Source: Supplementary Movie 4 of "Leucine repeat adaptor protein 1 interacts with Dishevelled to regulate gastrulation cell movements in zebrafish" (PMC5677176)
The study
The authors made zebrafish lacking the adaptor protein Lurap1, using TALEN-induced mutation of the lurap1 gene, and test what this protein does in the cell movements of gastrulation and whether it is connected to Wnt/planar cell polarity signalling.

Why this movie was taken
It is part of the basic description of cell movements in the mutant; a matching wild-type movie was taken. The embryo is a maternal-zygotic lurap1 mutant (neither maternal nor zygotic functional gene product) at about 90% epiboly, live in agarose. Single panel, differential interference contrast (grey), no fluorescent marker. The view shows notochord cells; anterior is at the top. Coloured dots mark 20 randomly selected cells and the coloured lines trace their paths; colours only tell cells apart and are reused. Recording lasted 30 min; the methods give intervals of 15 or 30 s, and 60 frames would fit about 30 s. No clock or scale bar is printed.

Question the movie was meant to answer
How do individual notochord cells move in an embryo without Lurap1: in which direction, how far, and along what kind of path?

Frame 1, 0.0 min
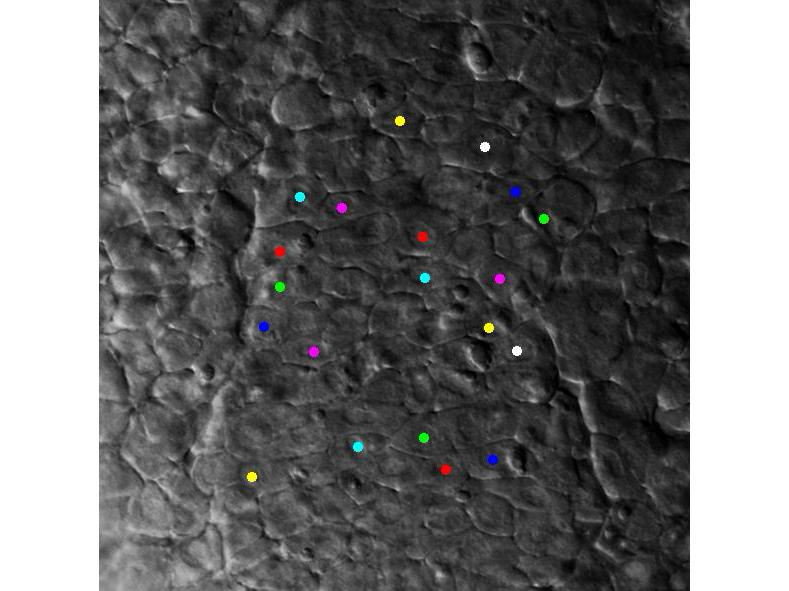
The chordamesoderm, the future notochord, lies here as a broad midline plate of cells between two fields of paraxial mesoderm. In wild-type zebrafish at this stage, Wnt/planar cell polarity signalling helps these cells elongate and align across the midline. They then crawl between their neighbours mediolaterally, and this intercalation narrows the plate and lengthens it head to tail. Lurap1 is known from cultured migrating cells as an adaptor that links the kinase MRCK to the unconventional myosin MYO18A, driving actomyosin flow behind the leading edge. Its loss could therefore weaken protrusion-driven movement, its orientation, or both; the tracks will test this through each cell's direction, distance and straightness.

At the start, the mutant has already set its notochord apart: a groove-like boundary runs along much of each flank, though toward the head the edges are harder to follow. Axial fate and tissue separation have thus at least partly proceeded without Lurap1. The plate is still several cells wide. Some cells are stretched across the midline with tapered ends, while others remain rounded or polygonal, so mediolateral polarization looks present but uneven. Whether that is a defect or simply the stage requires the wild-type movie. The marked cells have no paths yet, so motility cannot be judged.

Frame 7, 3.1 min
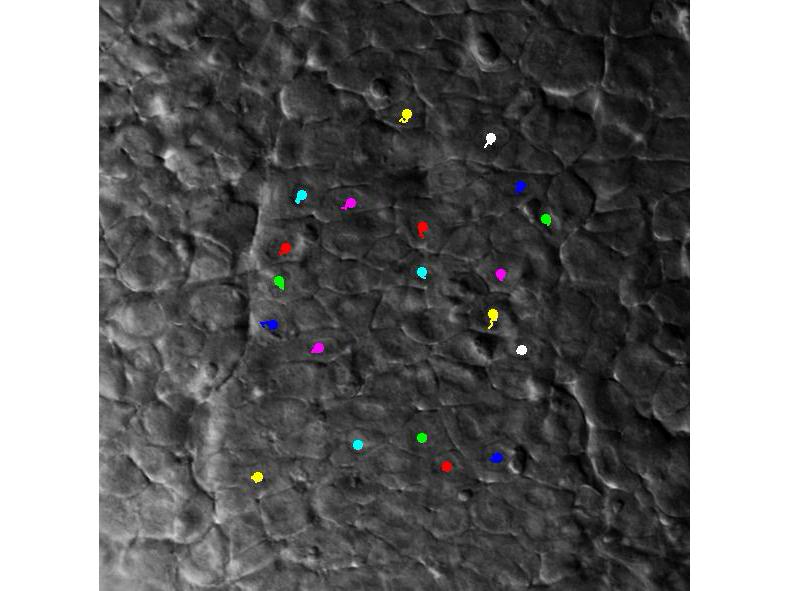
The mutant notochord cells are motile, but in these first three minutes they make only short, wavering movements, each well under a cell diameter. Most marked cells in the anterior two-thirds of the plate edge headward, while the most posterior group hardly shifts along that axis. This difference is an early sign of lengthening, probably because intercalation pushes the cells apart along the axis, though it is too small and brief to be firm.

Convergence is less clear. Several cells beside one flank step toward the midline, but cells near the opposite flank drift the same way, away from it. A shared sideways shift of embryo or tissue would explain much of this, and no tracked cell clearly wedges between two neighbours.

The first flank's boundary looks straighter and can be followed further toward the head. Tension along the notochord interface could smooth it this way, but a slight change of focal plane could also reveal it.

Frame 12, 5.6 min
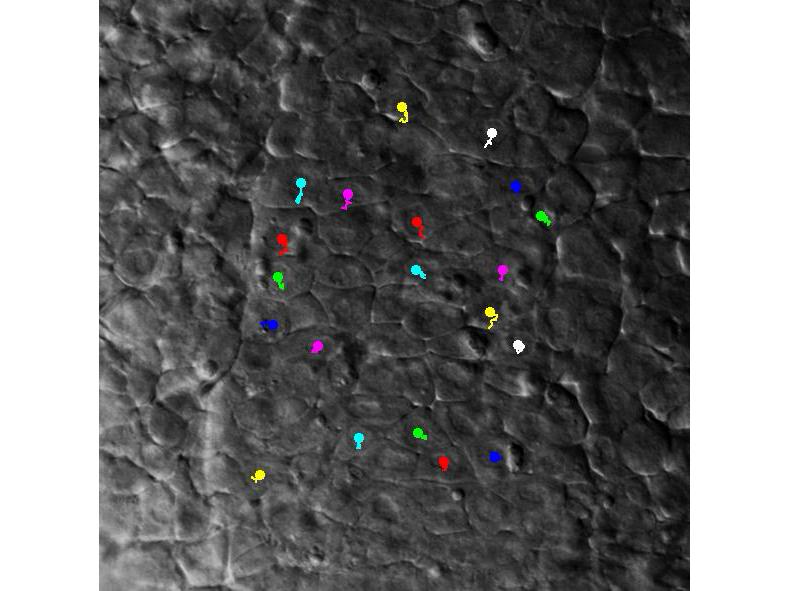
The mutant notochord cells keep moving headward, and the plate is spreading along its axis more convincingly in one place. In the row beside the first flank, the front cell advances most, those behind it progressively less, and the rearmost barely moves. Neighbours draw apart in sequence, widening the row's front-to-back span by about a tenth. Intercalation or cell reshaping could produce this, but no tracked cell is seen inserting between neighbours.

The posterior group, nearly still earlier, now edges headward too, about as far as the mid-plate cells beside the second flank. The front-to-back gradient I suggested is therefore weaker among tracked cells, yet it persists in the untracked tissue: notochord ahead of the group moves headward most and tissue behind it hardly at all, a stretch of nearly 2 percent. Paraxial mesoderm beside the first flank stretches similarly, so this lengthening does not belong to the notochord alone.

Sideways drift has largely reversed: central and opposite-flank cells step toward the first flank, while cells beside it move little across the axis. That leaves slight net narrowing, compatible with convergence but only a fraction of a cell width. The paths still bend and double back, so the cells are motile without Lurap1, but persistent mediolateral travel is not yet evident.

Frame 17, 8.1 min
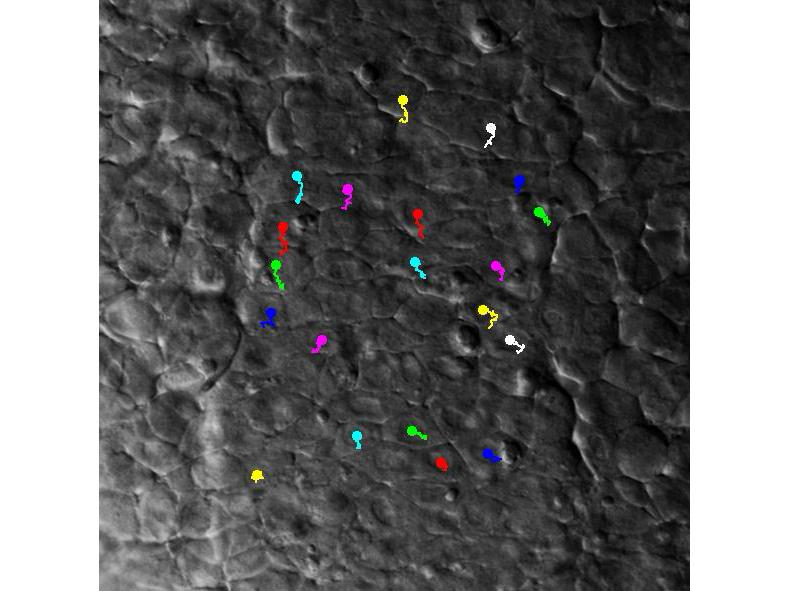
The notochord cells now show their clearest convergence so far, but only from one side. At mid-plate and posterior levels, cells near the second flank step toward the midline, each by a small fraction of a cell width, while cells beside the first flank shift little across the axis. The tracked plate therefore narrows there by a few percent; the anterior pairs do not close up. Mediolateral intercalation is a likely cause, but no tracked cell visibly wedges between neighbours.

Axial stretching has also moved. In the row beside the first flank, the rear cells catch up with the front cell, partly undoing the spread I described earlier. The gap between this mid-plate region and the posterior group, which hardly advances, now widens instead. Without Lurap1 these cells still travel headward along fairly steady, if wavering, paths.

The first flank's straight interface now looks broken, which weakens my tension idea and favours a change of focal plane.

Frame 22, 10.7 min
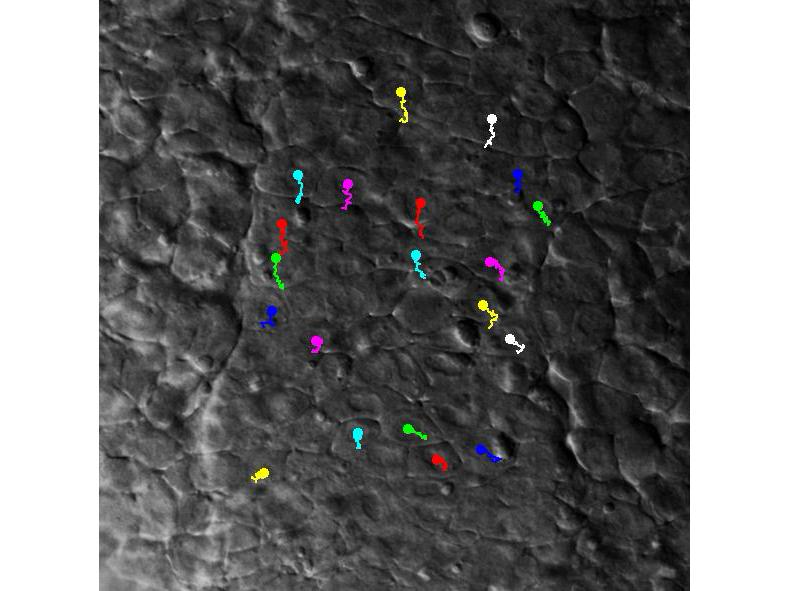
The mutant notochord cells now converge from both sides at the posterior end, where earlier narrowing came from the second flank alone. The rearmost tracked cell beside the first flank moves toward the midline, while three cells on the opposite side step the other way, each by a fraction of a cell width. Their span shrinks by about six percent. Opposed movement cannot be a shared sideways drift, so active mediolateral movement, or cell reshaping, is more likely. It is not uniform: one mid-plate cell near the first flank turns back toward that flank, and several others barely shift across the axis.

Headward travel is also uneven. A central cell and the two front cells advance most, whereas the front cell of the first-flank row nearly stalls and the posterior cells lag. The tracked plate lengthens only slightly, and untracked landmarks ahead also shift headward, so tissue movement contributes. No insertion between neighbours is visible.

The first flank's interface is continuous again while the second's fragments anteriorly, further supporting a focus change.

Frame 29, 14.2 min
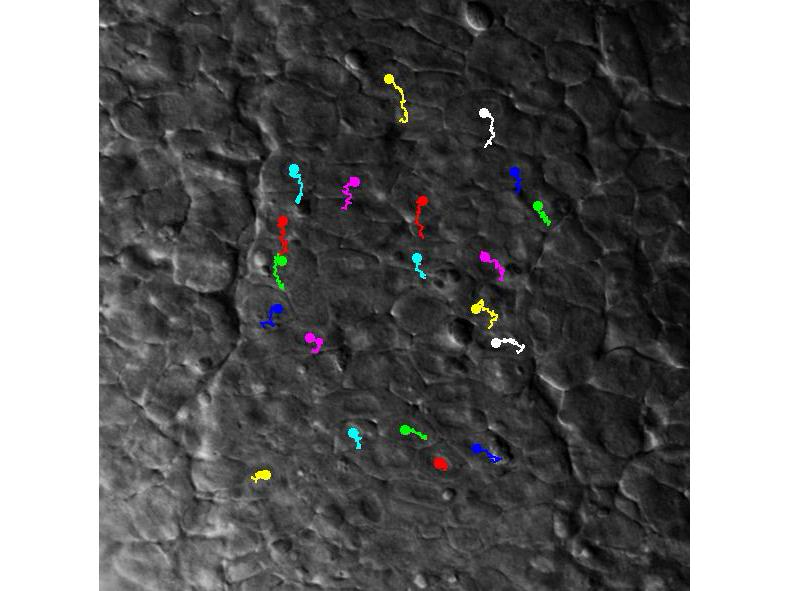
The mutant notochord plate now converges most strongly at mid-level. Two cells beside the first flank step toward the midline while three beside the second step the other way, and central cells barely move sideways. The widest of these pairs closes by about 8 percent. The rear cell of the second-flank group goes furthest, roughly a quarter to a third of a cell width along a nearly straight path, so at least one cell can make a persistent mediolateral run without Lurap1. The posterior convergence I described has slowed.

Headward travel now largely stalls behind the front pair, and some mid-plate and posterior cells slip slightly tailward. The front cells keep advancing, so the tracked plate lengthens by a few percent, and untracked landmarks at its two ends separate too. A uniform drift cannot produce this. Convergence and extension are probably coupled here through intercalation or cell reshaping, though no insertion is visible. Guidance remains imperfect: one cell moves back toward the first flank, and a posterior one moves away from the midline.

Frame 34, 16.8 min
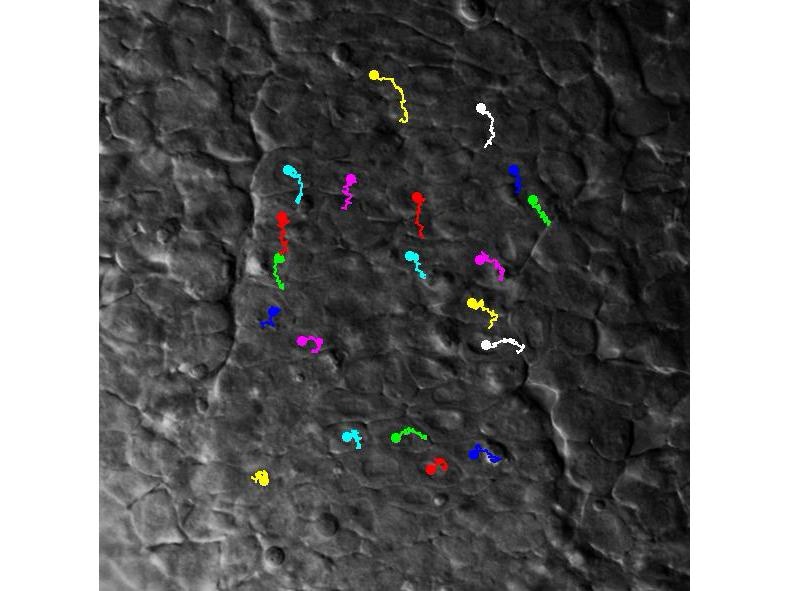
The mutant notochord plate now lengthens mainly by its two ends moving apart. The front pair still advances headward while all five posterior cells, which had stalled, slide tailward. The distance between these groups grows by nearly 3 percent, and untracked landmarks beyond both ends separate similarly, so the tissue itself is stretching along the axis.

Narrowing is weaker than before. Almost every tracked cell shifts toward the first flank, as do untracked landmarks, so most of this sideways travel is probably shared drift. Second-flank cells move only slightly farther than first-flank cells, closing the plate by 1 percent or less on average, more at its rear. The long run of the rear second-flank cell continues, but drift now contributes to it.

The foremost cell, already veering toward the first flank, now moves mostly sideways, widening the front pair by about an eighth. Shared drift supplies perhaps a third of that step. Such a turn could reflect uneven guidance without Lurap1, though one cell cannot establish a defect. No insertion between neighbours is visible.

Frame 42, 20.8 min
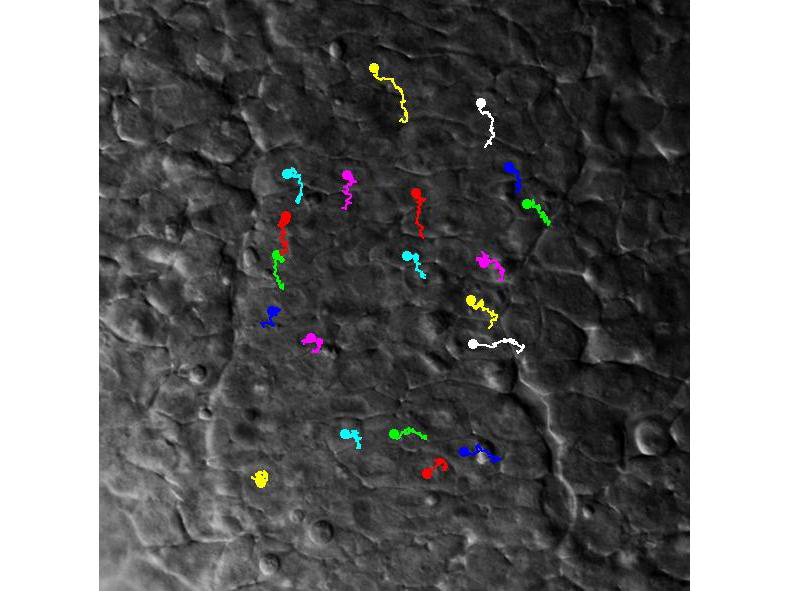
The mutant notochord cells now converge most strongly just behind mid-plate. The rear second-flank cell continues its nearly straight run toward the midline while its counterpart near the first flank reverses and steps inward. Their gap closes by about 12 percent; the outermost posterior pair closes by only 3 to 4 percent, entirely from the second flank. Central cells drift only slightly toward the first flank, so shared drift cannot explain this. The second-flank interface and adjoining paraxial cells move inward too, so convergence involves neighbouring tissue.

The run also changes who lies behind whom. The runner began lateral to and just behind another second-flank cell; it has now slid directly tailward of that cell, and the axial distance between the two has nearly doubled since the start. A side-by-side arrangement becoming front-to-back is what mediolateral intercalation predicts, although the runner's membranes cannot be followed well enough to see what it passes.

Axial extension continues more slowly: the front pair advances again, but the posterior group has mostly stopped sliding tailward.

Without Lurap1, individual paths differ widely: the runner has travelled roughly a cell width, while its counterpart has looped back across the axis. The foremost cell, which had turned sideways, has resumed a headward course, so that turn was temporary and weak evidence of faulty guidance.

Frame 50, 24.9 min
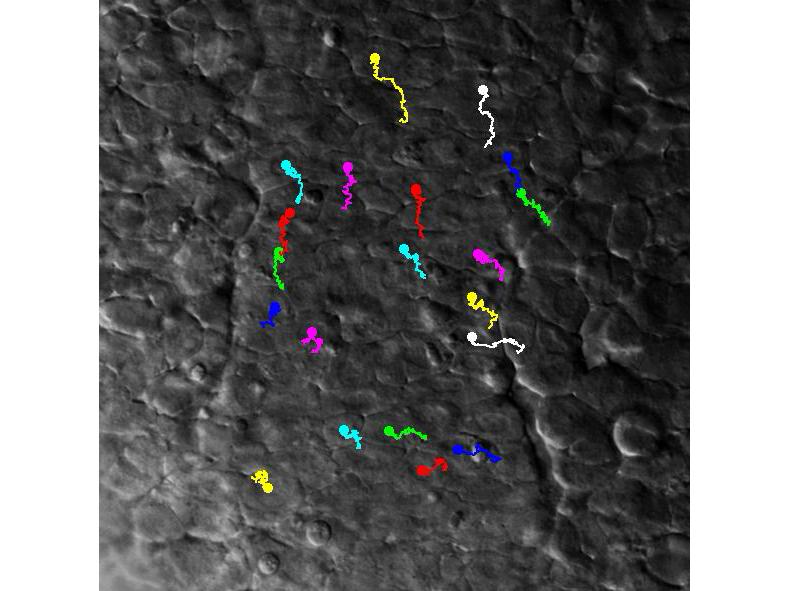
The mutant notochord plate lengthens again, with headward travel graded along its axis: the front pair advances most, mid-plate cells less and four posterior cells barely. The front-to-posterior distance grows by about 3 percent, and untracked landmarks beyond the two ends also separate, so the tissue stretches rather than merely drifting.

Narrowing has shifted. Just behind mid-plate it nearly stops, as the second-flank runner ends its sideways run and turns headward. The plate instead closes by about 4 percent further forward, where one cell beside each flank steps inward, and by about 6 percent between the outermost posterior pair. Here the first-flank cell, after circling in place for most of the movie, moves tailward and toward the midline. Its second-flank counterpart has become narrow and tapered, and its medial tip now points into the seam between two tracked neighbours nearer the midline. This looks like the start of a wedge, so cells lacking Lurap1 can probably still intercalate, in turns rather than together.

Paraxial cells beside the posterior second flank move inward farther than the adjacent tracked notochord cells, so neighbouring tissue is converging too and may help compress the plate.

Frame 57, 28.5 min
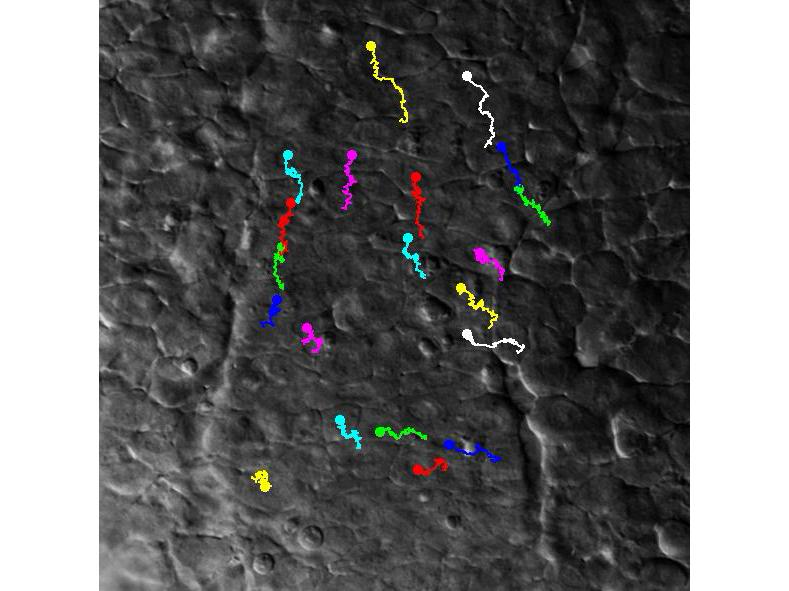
The mutant notochord plate keeps lengthening while narrowing from both sides, so convergence and extension are still coupled. The front pair again advances most and the posterior cells least, adding about 2.5 percent to their separation. At mid-level, four first-flank cells edge inward while several second-flank cells step the opposite way, closing one pair spanning the plate by 6 to 7 percent. The second front cell now turns toward the midline, narrowing the front pair by about a tenth. The posterior cells shift toward the first flank with their untracked neighbours, so much of that movement is shared drift. The tapered second-flank cell there nonetheless moves farther than the cell tailward of it and appears to work its medial end between its two neighbours, which is what an intercalating cell would do.

Over the whole track, front-to-posterior distance grows by about a fifth. The outer pairs posteriorly and just behind mid-plate close by about a quarter, but mid-level pairs by only about an eighth, and the front pair ends farther apart. Anterior cells travel mainly headward, posterior ones mainly across the axis, along wavering paths. Lurap1 is therefore not essential for convergence or extension here, probably through intercalation; whether speed or straightness is reduced needs a wild-type comparison.

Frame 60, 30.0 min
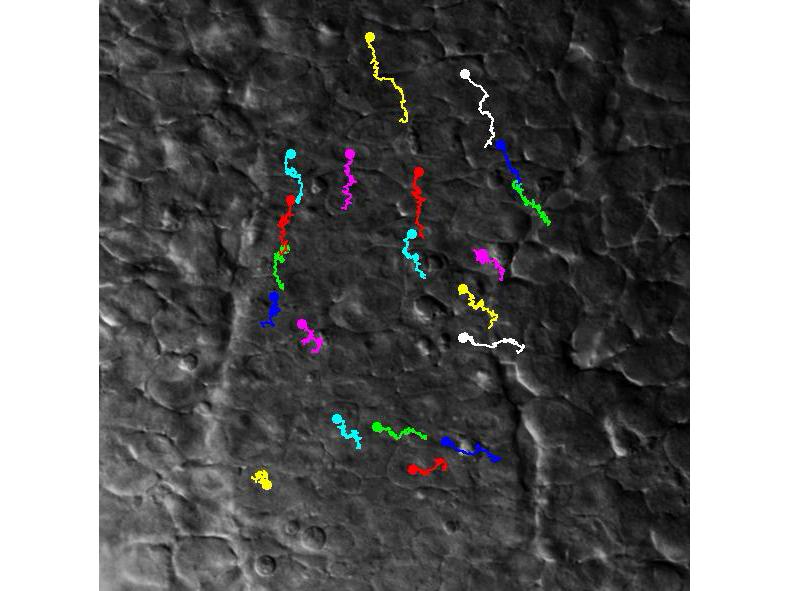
The mutant notochord plate closes the recording with its axial stretching slowed. The foremost cell advances steadily headward, but the other front cell gains little and the posterior group edges headward too, adding only about 1 percent to the front-to-posterior distance.

Convergence is now patchy. The outermost posterior pair closes by about 2 percent and the second-flank runner steps toward the midline again, but two first-flank cells at mid-level slip outward and two second-flank cells back away, undoing some of the preceding narrowing. Such small reversals look more like fluctuating protrusion or jostling than a directed phase.

Over 30 minutes, net displacement ranged from less than half a cell diameter to roughly two, varying about sixfold, with paths from nearly straight to tightly looped. Second-flank cells crossed much farther than first-flank cells, probably because shared drift added to their convergence. Cells lacking Lurap1 therefore still converge and extend the plate; only the wild-type tracks can reveal a subtler loss of speed or directionality.

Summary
Convergence and extension narrow the chordamesoderm across the midline while lengthening it head to tail. Wnt/planar cell polarity signalling is known to orient this process. In this mutant, a notochord bordered by paraxial mesoderm was present from the start.

Early on (0–8 min), its cells moved mainly headward, with wavering sideways steps. Posterior cells converged from opposite sides by 10.7 min and mid-plate cells by 14.2 min, which uniform drift cannot explain. The front and posterior groups separated in every interval, fastest at 14–17 min. Convergence was strongest behind mid-plate around 20.8 min, shifted forward and posteriorly by 24.9 min, and became patchy by 30 min.

Overall, front-to-posterior distance grew by about a fifth. Narrowing was uneven: about a quarter between the outer pairs behind mid-plate and posteriorly, roughly 10–16% at mid-plate, and under 10% further forward; the front pair widened by about an eighth. Paraxial tissue also stretched along the axis, so not all lengthening is the notochord's own. Two events look like intercalation: a second-flank cell slid from beside a neighbour to directly behind it by 20.8 min, and from about 24.9 min a tapered posterior cell appeared to wedge between two others.

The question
Anterior cells travel mainly headward and posterior cells mainly across the axis. Eighteen of 20 end headward of their starts, one shows no net axial movement and one ends tailward; shared tissue movement adds to this, and drift toward the first flank inflates second-flank travel. Net displacement runs from under half a cell diameter to about two, nearly sixfold. Paths vary from nearly straight to tightly looped, and one cell makes a long mediolateral run.

Without Lurap1, directed convergence and extension persist. In the matching wild-type movie, measured the same way, tracked cells spread about 31% along the axis, against 19% here. Narrowing (about 20% against 16%) and path straightness are slightly greater in wild type, but overlap given the scatter between cells. This suggests weaker extension rather than lost direction. It compares one embryo of each kind, with cells chosen in somewhat different places and no printed clock, and the movie of a mutant given Lurap1 did not extend more (about 17%), though it narrowed more. A later study reports impaired convergence and extension in these mutants, and also delayed epiboly, which complicates stage matching [PMC8699034].

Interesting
First, net direction changes along the axis, from headward anteriorly to mediolateral posteriorly. The wild-type movie shows the same pattern, so it is probably normal: posterior cells may simply be at an earlier phase of convergence. The pattern is clear; the cause is a guess. Drift-corrected tracking in several mutant and wild-type embryos, with cell-shape measurements, would test it.

Second, convergence comes in local turns: the second-flank runner crosses about a cell width, then turns headward, while others pause or reverse, though the smallest steps approach tracking error. In the paper's membrane-labelled movies, mutant notochord cells send filopodia in several directions, whereas a wild-type cell is a mediolateral spindle. Poorly oriented protrusions could make convergence intermittent, but none can be resolved here. Membrane and myosin reporters imaged every few seconds would test this.

Third, the posterior second-flank interface moves inward with paraxial cells, while the first-flank interface hardly shifts. Drift probably creates much of this asymmetry, but paraxial tissue could also push the notochord. I am fairly sure of the movement, and unsure of any push because focus changes. Three-dimensional imaging with laser cuts beside one flank, or mosaic mutants, could separate these.

